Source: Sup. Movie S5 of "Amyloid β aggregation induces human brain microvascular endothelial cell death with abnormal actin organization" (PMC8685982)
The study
The authors add amyloid β (Aβ42) to cultured human primary brain microvascular endothelial cells (hBMECs) and film Aβ and cells together in real time, using a quantum-dot-labelled Aβ probe (QDAβ), to study how Aβ affects endothelial cells in cerebral amyloid angiopathy.

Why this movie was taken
Other movies follow individual cells; this one uses cells cultured to confluence, with 10 µM unlabelled Aβ42 and 30 nM QDAβ. No untreated control is shown in this file. Three panels show the same field: left, greyscale view of the cells; middle, red QDAβ fluorescence, reporting where Aβ is; right, the two merged. The cells carry no fluorescent marker. Blue lines in some frames were drawn by the authors to mark areas of interest and are not signal. Inverted microscope, 20× objective, 37 °C, one image every 10 min; the printed clock (h:min) runs from 00:00 to 24:00. Scale bar 100 µm.

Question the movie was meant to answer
What happens, if anything, to the layer of endothelial cells and to the Aβ signal over 24 h with Aβ42, and where and when?

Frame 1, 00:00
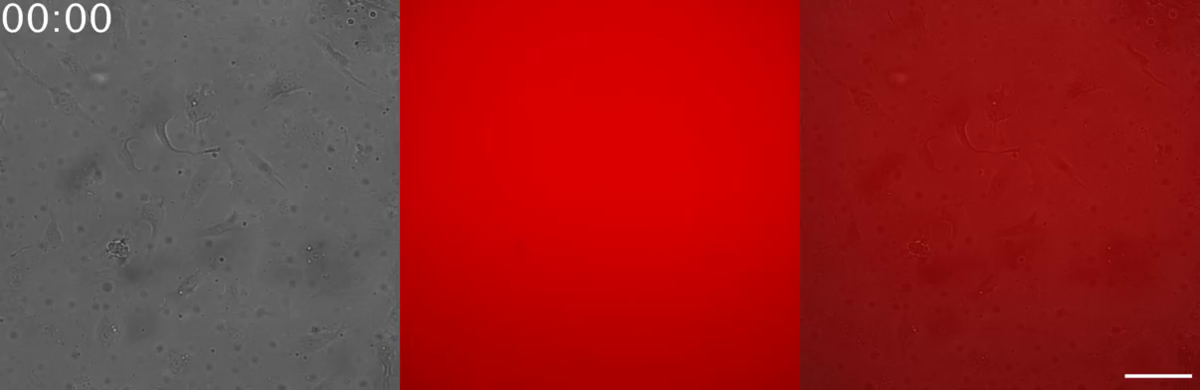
Human brain microvascular endothelial cells line the brain's capillaries, where they spread thin, anchor to basement membrane and seal to their neighbours through tight and adherens junctions, so that the blood-brain barrier depends on the sheet staying continuous. In cerebral amyloid angiopathy, Aβ builds up in vessel walls. Here 10 µM Aβ42 meets a confluent layer. From other work, Aβ42 at this concentration tends to assemble from monomers into oligomers and fibrils within hours, and the trace of QDAβ should join these assemblies and report where they form. The experiment asks whether Aβ gathers on the cells, and whether the cells stay spread and attached.

At the start the endothelial cells lie flat, so thin that most borders barely show in transmitted light; confluence therefore rests mainly on the culture description. A few curved or spindle-shaped edges stand out, probably cell margins or overlaps, and a few granular, rounded clumps may be dying cells already present before Aβ could act. QDAβ is still dispersed through the medium: its signal is smooth, without spots or cell outlines, and its fall-off toward the edges is probably uneven illumination. Aβ therefore shows no visible aggregation or cell binding yet, although small oligomers would be invisible at this resolution.

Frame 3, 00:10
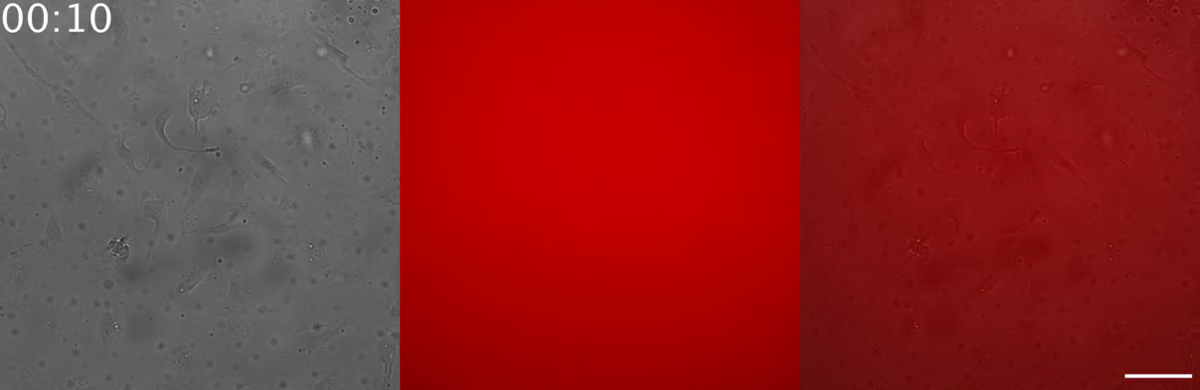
The endothelial layer keeps most of its form ten minutes into Aβ exposure, but one cell is already reshaping a thin margin. Left of the central curved cell, a half-ring becomes a closed oval loop about 35 by 55 µm around a smooth interior. A loop like this could be the rim of an opening through or between cells, or a folded lamella. It appears too early for aggregated Aβ to be its likely cause. The curved and spindle-shaped cells keep their positions and outlines, so their adhesions to the substrate still appear to hold, with no rounding. Some thin margins look crisper or fainter, which a slight focus shift could explain. The granular clump also persists unchanged.

QDAβ remains dispersed, with no spots or cell outlines. Its signal is slightly dimmer across the whole field, but without any local gain on cells this does not show Aβ being captured; bleaching, lamp variation or mixing of the medium would look the same. Aβ42 is probably still mostly monomers and small oligomers, as expected before visible assemblies form.

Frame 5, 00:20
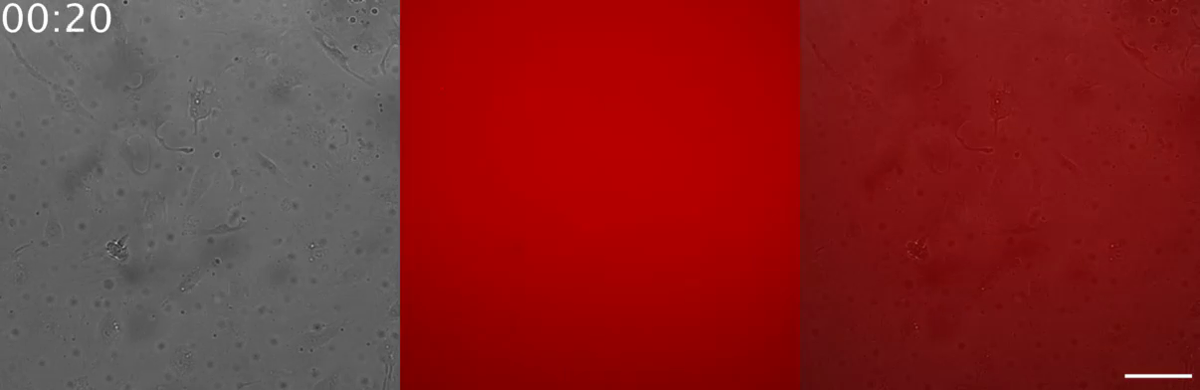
The endothelial cells are still motile, and one has pulled in a process. Near the centre, the long curved cell's tapered tip has withdrawn about 40 µm along its own axis toward the cell's arched end. A dark particle that lay beside the tip stays put, so this is not stage drift. About 4 µm/min suits a trailing tail whose adhesions have let go and which then recoils under actomyosin tension, though neither adhesions nor myosin is seen here. Cultured endothelial cells do this routinely, so without an untreated control it cannot be credited to Aβ42. The oval loop to its left stays closed around its smooth interior, and a second, smaller arc appears above it, so several thin margins are remodelling at once; slight refocusing may contribute.

No lasting gap or widespread rounding is visible, although the loop may enclose a small opening. QDAβ dims again across the field without outlining any cell, including the retracting one, so visible Aβ accumulation did not precede this movement.

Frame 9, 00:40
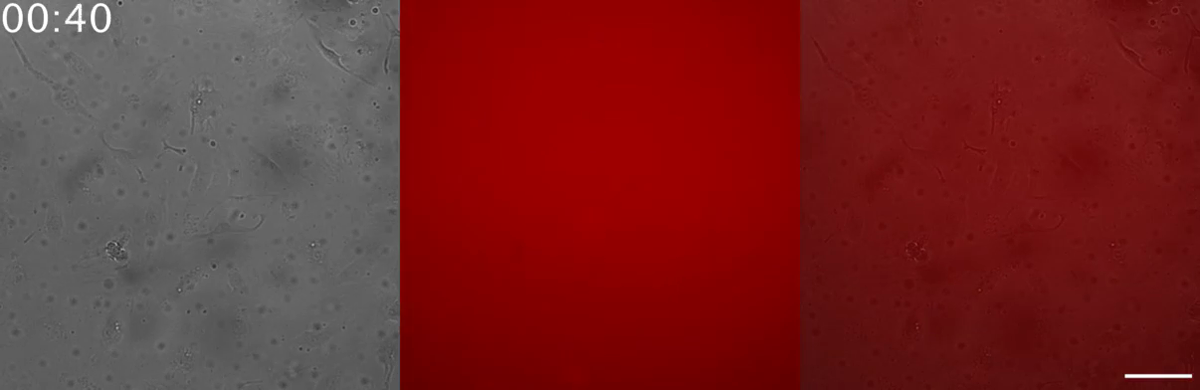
The endothelial cells keep remodelling their edges while the layer as a whole holds. Between 00:30 and 00:40 the central curved cell loses most of its arched arm, leaving a short forked remnant, roughly 80 µm down to 35 µm, while its blunt tip barely moves. Adhesion near that tip probably held while the arm let go and contracted, although a thin margin flattening out of view would look similar. This weakens my earlier reading of a tail recoiling toward a stable arched end: both ends have now shortened in turn, so which was the rear is unclear.

To its left, the oval loop shuts. It collapses to a narrow slit by 00:30, then to a faint arc and a short fragment by 00:40. If it rimmed an opening, a cell resealed it in about 20 minutes. Endothelial cells elsewhere seal holes through themselves with actin-driven lamellipodia (PMC8185649). A lamella folding back would look alike. The bipolar cell nearby, its nucleus and nucleoli visible, stays spread. No widespread rounding appears.

QDAβ dims further everywhere, without spots on these active edges, so nothing yet ties the remodelling to local Aβ accumulation.

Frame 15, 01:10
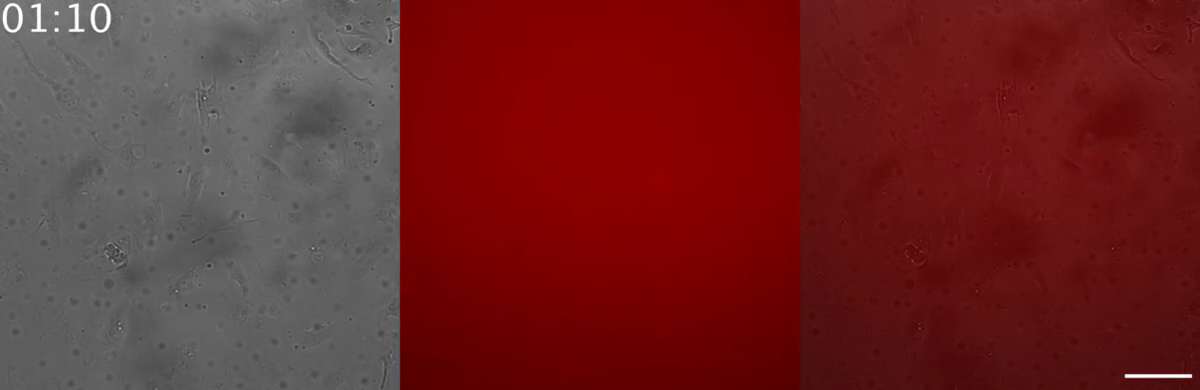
The endothelial cells keep reshaping their thin margins faster than the ten-minute sampling can follow, while the layer stays spread. Below the centre, a long margin with a hooked end, roughly 110 µm across, persists to 00:50 with its hook broadening, then is gone by 01:00. A short, thick edge stands out nearby at 01:00 and has itself gone by 01:10. Ridges this brief are probably lamellae lifting as ruffles, then folding back or flattening as actin turns over. The central cell's forked remnant is also no longer distinct. To its left, a new loop about 25 µm wide forms by 01:00, near the site of the one that shut, so a small opening may be forming again.

Not every attachment is holding. The ragged granular cell near the upper edge narrows between parallel fibres by 01:10, as expected when a margin draws back along retraction fibres. The broad shadows that shift are probably out-of-focus material, not cells leaving.

QDAβ remains diffuse and slightly dimmer, with no local gain at ruffling edges, so visible Aβ assembly has not begun here.

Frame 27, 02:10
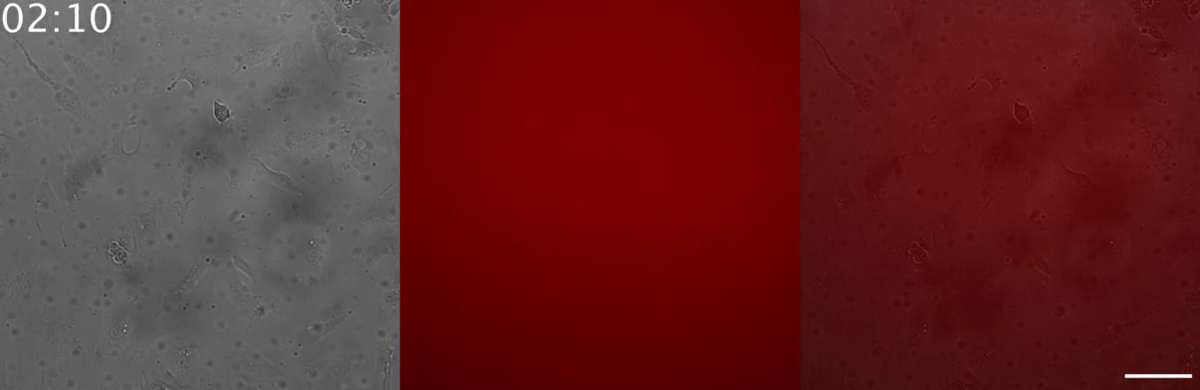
One endothelial cell is giving up its spread shape while a margin nearby opens into a ring. The ragged cell near the upper edge, already narrowing at 01:10, draws out a straight tether roughly 40 µm long by 01:20, fans out at 01:30, then gathers into a thick body from 01:40. By 02:00 it is rounded on a tether about 50 µm long, and by 02:10 it is a compact, angular, granular body about 25 by 35 µm with almost no tether left. Adhesions probably released in stages, the last one holding the tether while cortical actomyosin contracted the rest. Injury or early apoptosis could produce this, but so could mitotic rounding; no blebs or division are visible.

To the left, the small loop shrinks to about 12 µm by 01:40, then widens to a ring about 20 by 40 µm by 02:00. Its smooth interior suggests a growing opening through or between cells, or a thin fold. Beside the rounding cell, a neighbour's margin arches into a long hook by 02:00, then shortens.

QDAβ stays diffuse and slightly dimmer, without a spot on the rounding cell or the ring, so visible Aβ accumulation preceded neither.

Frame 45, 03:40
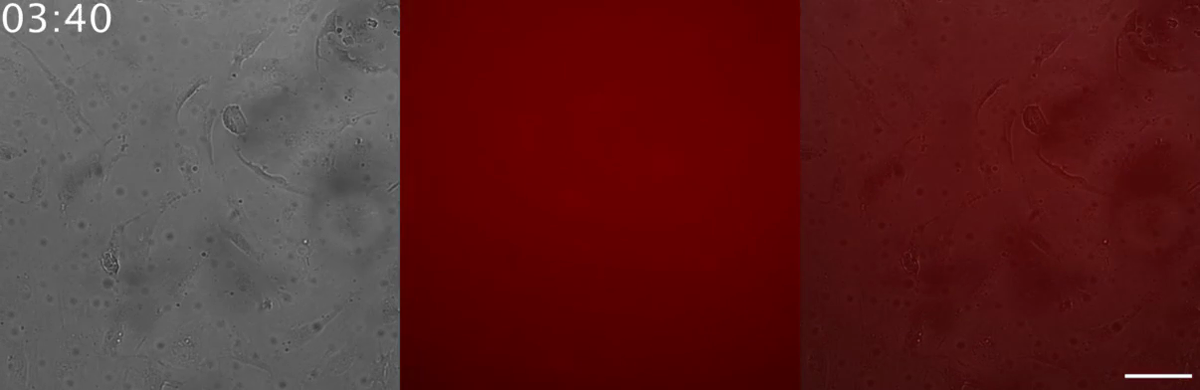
The endothelial layer opens and shuts a ring-shaped margin long before any visible Aβ deposit. Left of centre, the ring widens to about 60 by 70 µm by 03:00, stays open to 03:10, then breaks at 03:20 and has largely collapsed by 03:40. Its clean rim and smooth interior suggest a transient opening, later resealed by spreading lamellae, though a thin fold remains possible. In the same study, a cell given no Aβ42 also opens and closes such rings, so this can be ordinary behaviour.

The cell that rounded near the upper edge was not lost: by 02:30 it spreads into an angular body beside a thick curved tail, then gathers into a compact, ridged oval by 03:30 to 03:40. Repeated rounding suggests adhesions failing and reforming under cortical contraction, and argues against completed death or division.

Below it, a margin lengthens from about 70 to 130 µm and becomes thick and scalloped; persisting for 90 minutes, it looks more like a lifting or folding border than a ruffle.

QDAβ dims further. Faint mottling at 03:40 is too weak to call aggregation or to match to cells.

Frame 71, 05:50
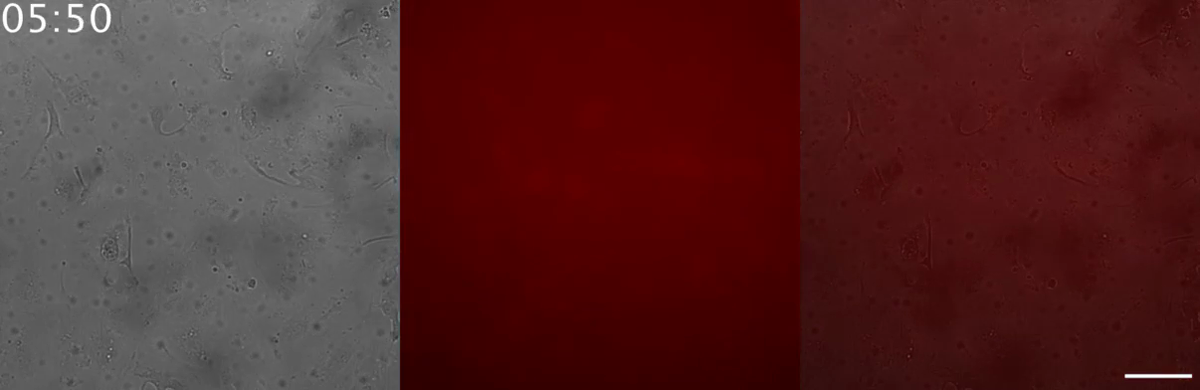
The endothelial cell near the upper edge survives another contraction. It rounds fully by 04:00, narrows to a spindle with short spikes by 04:30, then flattens into a faint granular patch by 05:00 that stays in place to 05:50. Adhesions probably re-formed as cortical tension eased. The spikes may be retraction fibres or filopodia guiding re-spreading. Only one body is seen, so division is unsupported, though a dying cell collapsing could also lose contrast.

The scalloped margin below persists, so that fold or lifted border is stable, while arched neighbouring margins still come and go. The curved edge around the corner clump is lost by 05:50 without a clear gap, which weakens my suggestion of early retraction there. The left-hand granular clump now looks more like a cell body, beside a straight new edge.

QDAβ is dimmer overall, but faint patches recur near the scalloped margin and a curved margin left of the flattened cell. These may be early Aβ deposits, yet they remain close to compression mottling.

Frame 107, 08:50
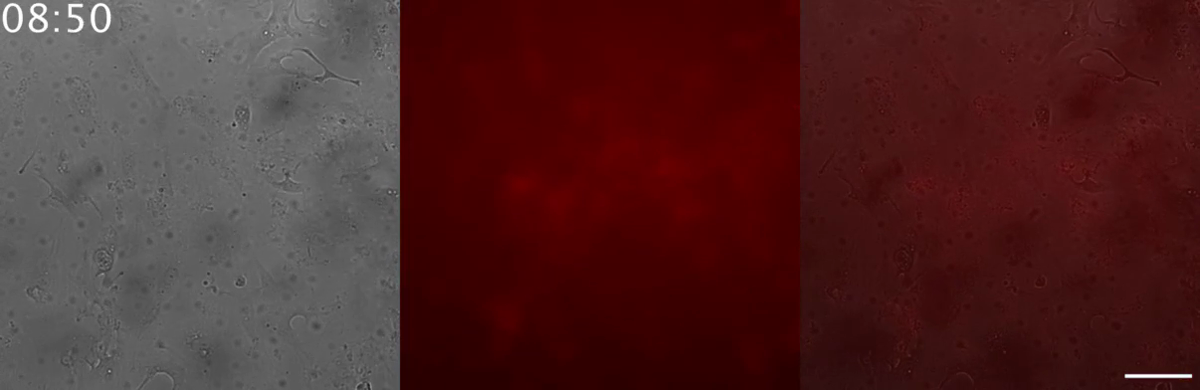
Aβ42 is now gathering into local deposits on the endothelial layer. From about 07:00 QDAβ patches stand out and brighten against a background that continues to dim, so fading alone cannot explain them. This supports my tentative reading at 05:50. The strongest lie left of centre and around the old scalloped margin. Another, below the left-hand granular cell, shifts about 25 µm by 08:50 and by then matches the outline of a single cell. Aβ has probably assembled and bound cell surfaces, perhaps with some uptake; settling aggregates could contribute, but would not be expected to follow a cell outline. This view cannot separate surface from interior.

The cells are also pulling in. Near the upper right corner, a looped margin opens by 06:50 around a smooth area about 50 by 70 µm, then thickens into a forked, pointed edge by 08:50, probably retraction around an opening like the ring seen earlier. The scalloped margin I called stable fades from 07:20, leaving a short, compact remnant, and the upper cell contracts again. The strongest deposits lie away from the looped margin, so Aβ accumulation and retraction overlap in time, without a proven local link.

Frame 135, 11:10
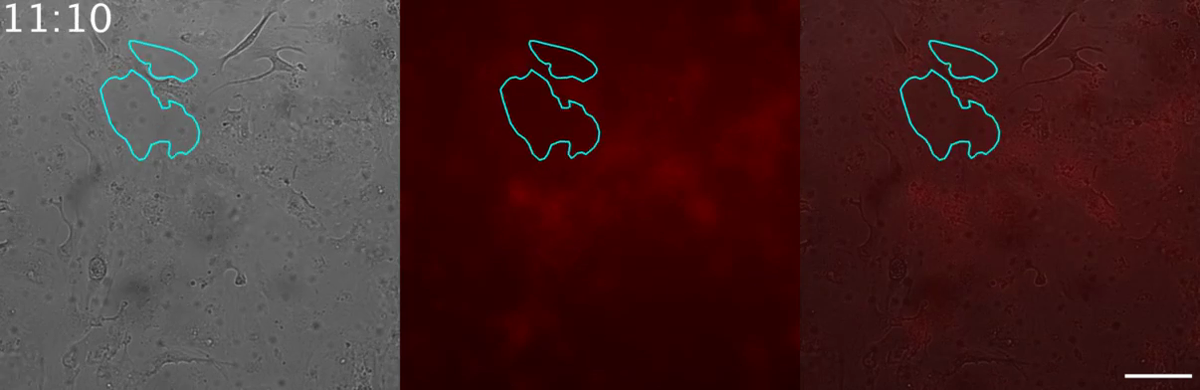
The endothelial layer may be losing continuity as cells pull in from their neighbours. From 11:00 the authors outline two smooth areas in the upper part of the layer, about 145 and 100 µm across at 11:10, which lack the granules of their surroundings. Between them, a flat granular cell turns angular by 10:00 and has narrowed into a compact bridge by 11:10, as expected if contraction outpaces adhesion. I read these as bare gaps, with caution. The same area was already as smooth before the outlines appeared, while the grain around it increased, so neither a thin lamella nor an earlier opening is excluded. Part of that new grain may be Aβ aggregates rather than organelles: in the same study it coats open substrate with Aβ42 present but not without it.

To their right, the looped margin I suspected of opening a gap collapses by 10:30 into a forked cell or edge beside a straight spindle. The upper compact cell spreads into a granular patch again, so contraction is not uniform.

QDAβ patches sharpen over granular areas, and one at lower left travels with its cell, which favours cell-borne Aβ. The outlined areas stay dim, and the gaps do not open where Aβ is brightest.

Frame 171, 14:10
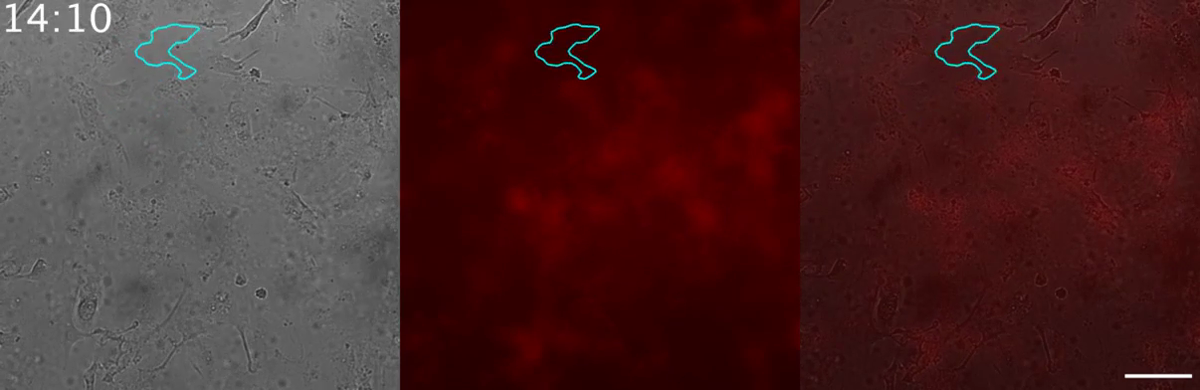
The endothelial layer appears to close much of its gap, though unevenly and mainly by the authors' tracing. The larger outlined area falls from about 10,000 µm² at 11:10 to 2,300 by 12:25, returns to 4,200 at 13:10, and is not outlined from 13:50 to 14:10. The compact bridging cell broadens into a granular body from 12:40, so neighbours are probably re-covering substrate with thin lamellae. Yet the area without an outline still looks smooth, so its covering is not seen directly. The upper gap joins the lower one at 12:50, extends toward the spindle cell at 13:40, then contracts to a notched area about 90 µm across.

Not every cell is recovering: the forked cell loses its shape by 12:10, and a small, dark granular ball stands near its former site from 13:40, possibly a dying cell or fragment, though a direct link is unproven.

QDAβ deposits strengthen over granular cells to the right and at lower left. The lower-left one has moved about 30 µm while spreading with the cell beneath it, so Aβ is probably attached to or inside that cell. The gap and newly covered area stay dim, with no local trigger for opening shown.

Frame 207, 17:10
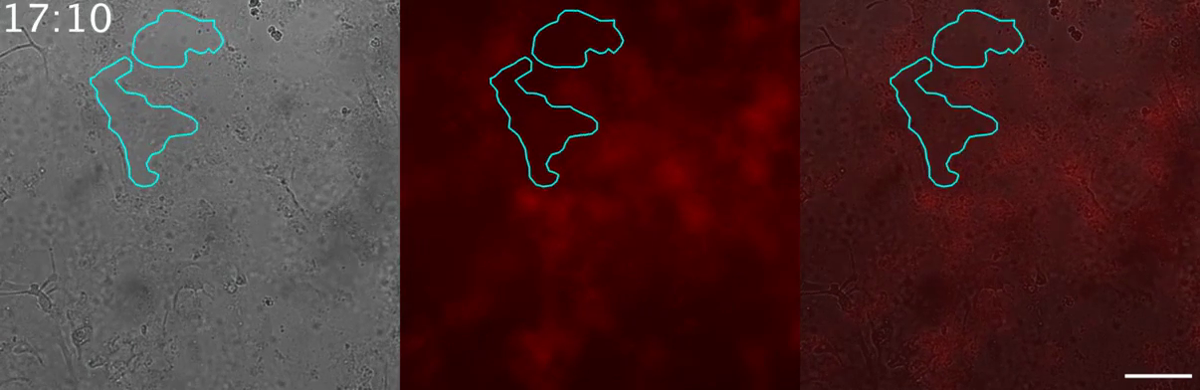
The endothelial layer's gap is back within ten minutes, so the closure I described at 14:10 was brief or partly a matter of tracing. The lower gap is outlined again at 14:20 and grows to about 190 µm long by 17:10. It meets the upper gap through a narrow neck at 15:10 and joins it widely at 16:20 before cells separate them again. Together they now span about 17,000 µm², the largest so far. The granular cells on the right push in and pull back, giving a scalloped edge. Protrusion and actomyosin contraction therefore still compete, with contraction probably gaining, though these thin borders rest largely on the authors' tracing.

At the upper edge, one cell probably dies. The spindle cell shortens and thickens by 15:10, and at 15:20 a chain of dark granular balls linked by a thin thread stands in its place. Breakup this fast suggests apoptosis, though no death marker confirms it. The earlier dark ball loosens into a granular patch, through re-spreading or disintegration.

QDAβ deposits brighten over granular cells, now bordering the lower gap's right side and tip. The gaps stay dim, but so do neighbouring cell-covered areas, so deposits could strain nearby adhesions without this showing that they do.

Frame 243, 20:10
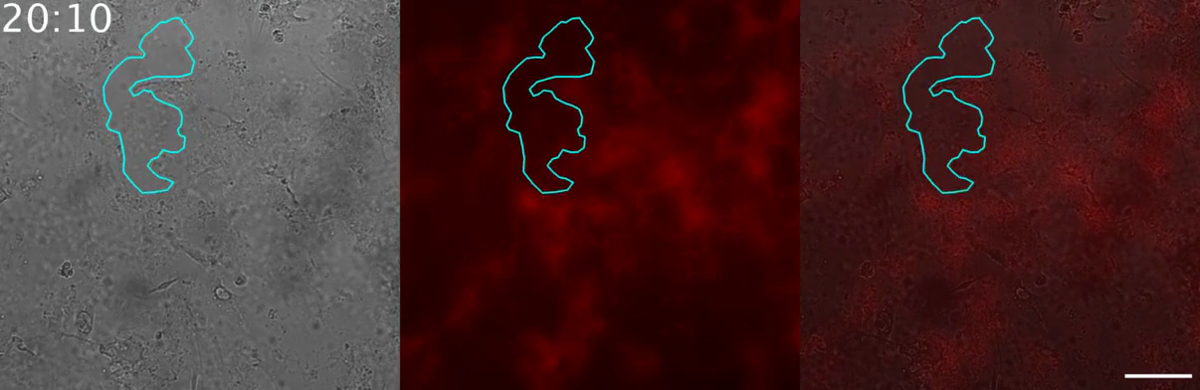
The endothelial layer fails to hold its bridge across the damaged area: the two gaps touch at 17:40, then join along their left side by 17:50 and stay joined to 20:10, in one opening about 260 µm long. The bridging cell has probably lost its far anchorage. It remains a tongue from the right, thinning to a sliver by 18:30, then becoming blunter. A pointed upper extension opens by 18:30 and is recovered by 19:10, while granular cells cover some of the lower tip. Area reaches about 20,000 µm² at 18:25 but returns to about 17,000, so contraction persists without clear net enlargement.

A second cell probably dies. At lower left, a branched cell collapses from 17:20 into a cluster of dark beads on straight processes, and by 20:10 only a compact beaded mass remains, as expected of apoptotic breakup without proving it.

Toward the right, a straight process about 50 µm long appears at 17:40 and is gone by 19:40. A smooth, arc-edged area then forms below it, either a spreading lamella or a new gap.

QDAβ deposits hold position, brighten, and spread somewhat at lower left; the joined gap remains dim, so its opening still does not track local Aβ gain.

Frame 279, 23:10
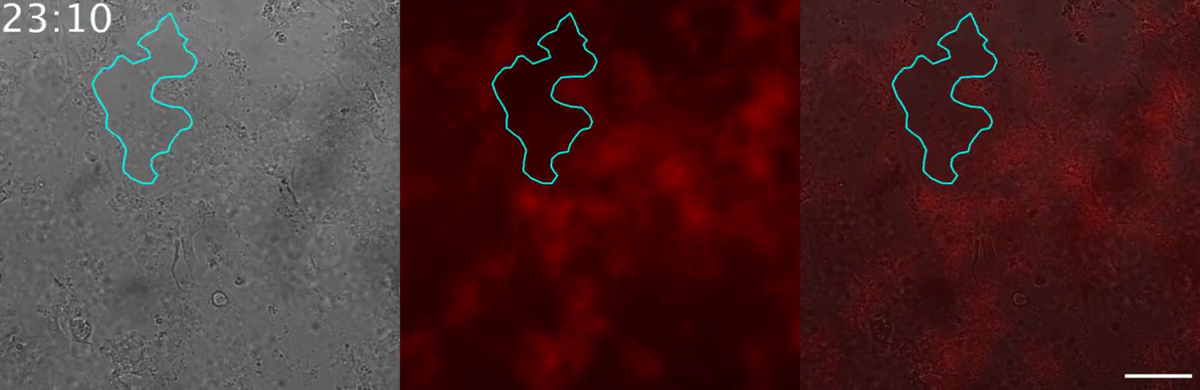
The endothelial layer leaves its opening unrepaired, with cells withdrawing on some sides and advancing on others. The former bridging cell pulls its thin tip back about 30 µm by 20:40, then stays a blunt granular lobe. With the opposite margin retreating slightly, the space between them widens from about 35 to 85 µm. The tongue probably lost its front adhesions and settled on those farther back. Meanwhile, cells cover the lower right recess by 22:40, probably with thin lamellae, so the gap remains about 250 µm long; its area swings between about 15,000 and 20,000 µm² and ends near 17,000. This supports a local balance between spreading and contraction rather than steady detachment, although the margins remain approximate.

Below the gap, branched processes give way by 22:10 to a loop about 40 by 70 µm around a smooth patch, resembling the early rings; it narrows to a pair of upright edges by 23:10. Cells there can still open and reshape margins, while the rounded cell nearby persists.

QDAβ deposits keep their positions but continue to brighten, so Aβ is still accumulating on cells. The gap stays dim while its edges move, so this remodelling needs no visible new Aβ deposition inside it.

